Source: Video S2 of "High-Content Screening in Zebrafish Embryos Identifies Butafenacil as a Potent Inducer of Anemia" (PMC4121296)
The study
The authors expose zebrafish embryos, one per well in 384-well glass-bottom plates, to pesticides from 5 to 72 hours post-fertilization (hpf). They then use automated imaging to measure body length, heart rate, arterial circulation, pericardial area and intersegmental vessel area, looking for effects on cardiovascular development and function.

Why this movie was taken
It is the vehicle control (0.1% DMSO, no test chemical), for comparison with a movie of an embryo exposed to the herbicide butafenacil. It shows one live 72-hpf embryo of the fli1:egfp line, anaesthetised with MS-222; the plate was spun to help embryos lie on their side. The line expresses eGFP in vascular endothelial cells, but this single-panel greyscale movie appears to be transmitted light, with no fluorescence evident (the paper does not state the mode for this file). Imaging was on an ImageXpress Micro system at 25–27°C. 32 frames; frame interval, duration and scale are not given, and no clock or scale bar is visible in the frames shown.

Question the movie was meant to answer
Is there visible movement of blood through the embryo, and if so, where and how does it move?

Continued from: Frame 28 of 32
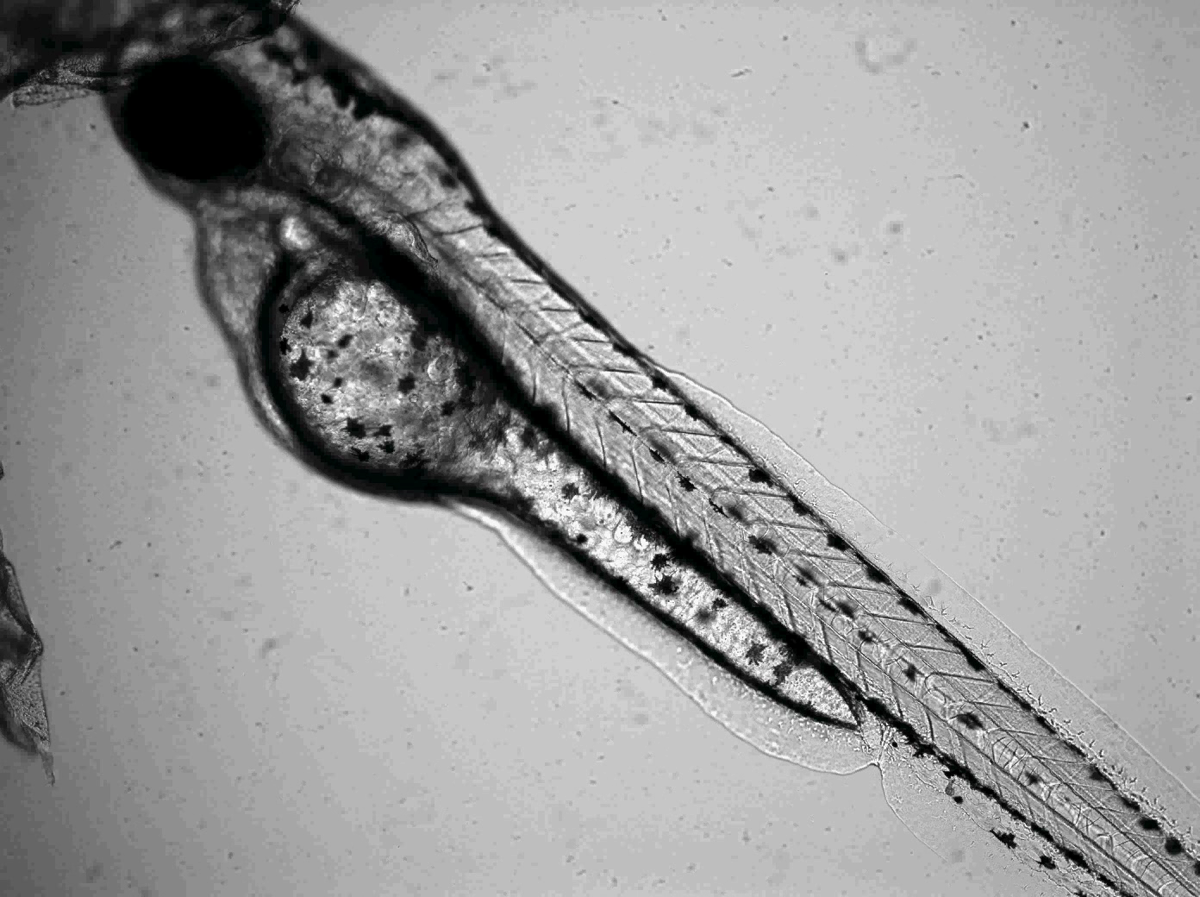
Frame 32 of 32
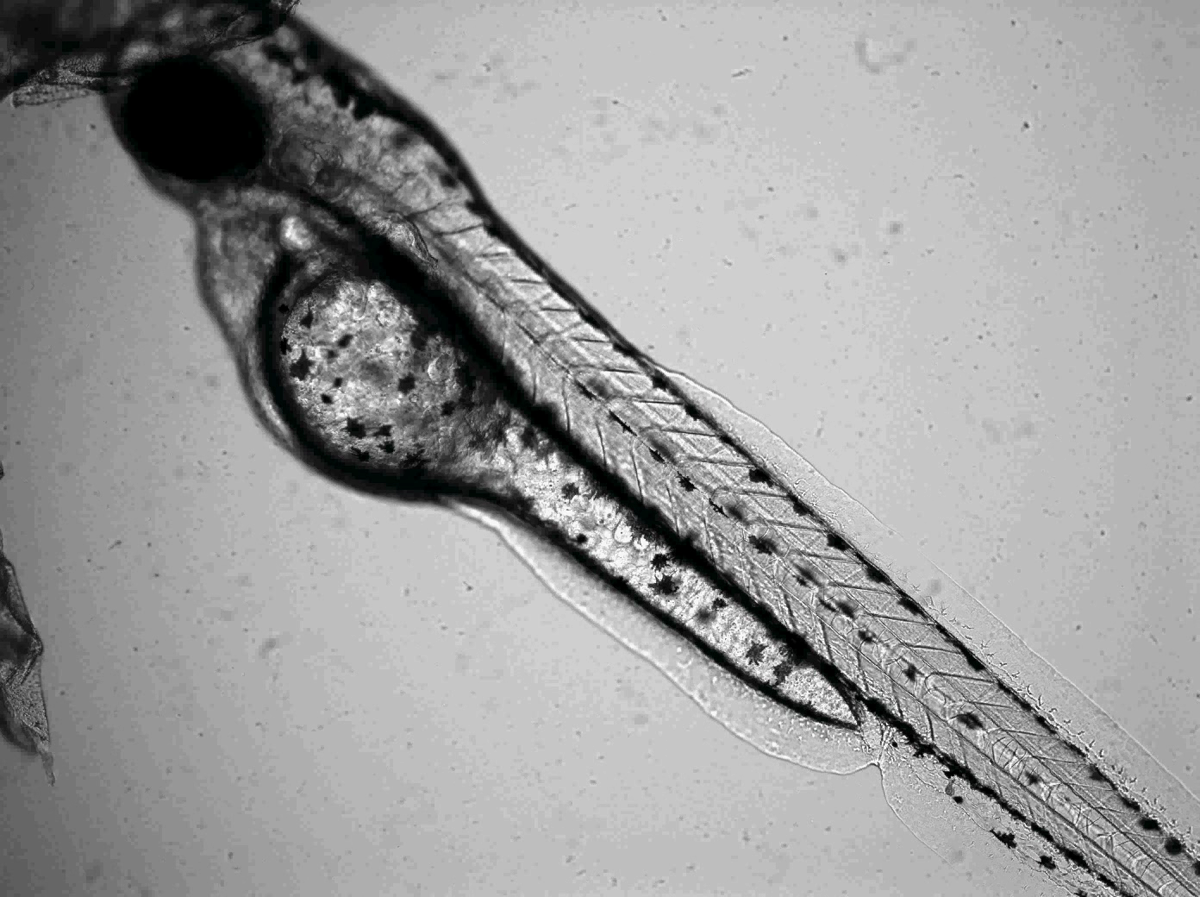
The heart is still beating and blood still circulating as the clip ends. The tissue between eye and yolk is at a different phase from the last note, and the aortic cells are separate spots again, the slow part of the arterial pulse. The slow tailward step in the aorta recurs between surges, and the vein beside the yolk extension now carries its cells somewhat faster than before.

On the movie's question, red cells visibly move through the embryo. They run tailward in the dorsal aorta, up intersegmental arteries, along the dorsal longitudinal vessel and down intersegmental veins. Over the whole clip, cells in the posterior cardinal vein shift headward, completing the return toward the heart, although this crowded stream is harder to follow. Cells also stream through the tail-vein network behind the vent, whose direction is less certain. The final approach to the atrium across the yolk cannot be followed cell by cell.

This is what an untreated circulation should show. If butafenacil depletes red cells by blocking haem synthesis, a treated heart could still beat while few cells passed, so the number of moving cells would be a better test of that effect than heart motion.

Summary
At 72 hpf this control embryo has a working, pulsatile circulation. The tissue between eye and yolk repeats its pattern about every three frames from start to finish, and the dorsal aorta pulses at the same period: its red cells streak during the surge and separate into spots as flow slows. In the slow phase they advance about two-fifths of a muscle block tailward per frame; during the surge they move too far to match reliably. Cells climb some intersegmental vessels, pass along the dorsal longitudinal vessel and descend others. Those in the posterior cardinal vein shift headward. One intersegmental vein beside the yolk extension slows between about frames 13 and 19 and then recovers, with no change in the heartbeat. The body outline stays still, fitting a pacemaker that keeps firing while MS-222 silences trunk muscle. Frame timing is unknown, so no rate in beats per minute follows.

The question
Yes. Red cells move through the aorta, intersegmental vessels, dorsal longitudinal vessel, cardinal vein and tail-vein network, in pulses tied to the heart. Comparing frames 1 and 2 shows it: aortic streaks become separate cells in new places. Flow is tailward in the aorta, upward in intersegmental arteries, downward in intersegmental veins and headward in the posterior cardinal vein. The cardinal vein's direction rests on matching a crowded stream over many frames; direction in the tail vein is less certain. The band along the front of the yolk changes with every beat, but wall motion could explain it, so the last stretch into the atrium is not resolved. In the butafenacil movie the heart also beats rhythmically, but only about a tenth as many cell-sized moving features appear in a comparable tail region. That fits fewer or paler red cells, though it compares one embryo with one, and focus and contrast differ.

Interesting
1. Neighbouring parts of the heart region change in opposite directions, and the aortic surge returns at a fixed point in that cycle. This could be atrium and ventricle emptying in turn. I am confident of the shared rhythm, less of the chambers, and slow sampling could alias a faster beat. High-speed imaging with a heart-muscle reporter would settle both.

2. The slowing in one intersegmental vein involved at least two cells together while the heart and aorta kept their rhythm. A temporary rise in outlet resistance is my guess. Fast imaging of that vein, its neighbours and its junction with the cardinal vein would show whether blood was diverted or a cell lodged there.

3. The dorsal longitudinal vessel flows headward in one tail stretch and tailward in the next. One intersegmental artery probably feeds both stretches, with veins on either side draining them. I am fairly sure of the directions, less of the left-right layout. Three-dimensional imaging of the fli1:egfp vessels with labelled red cells would test it.

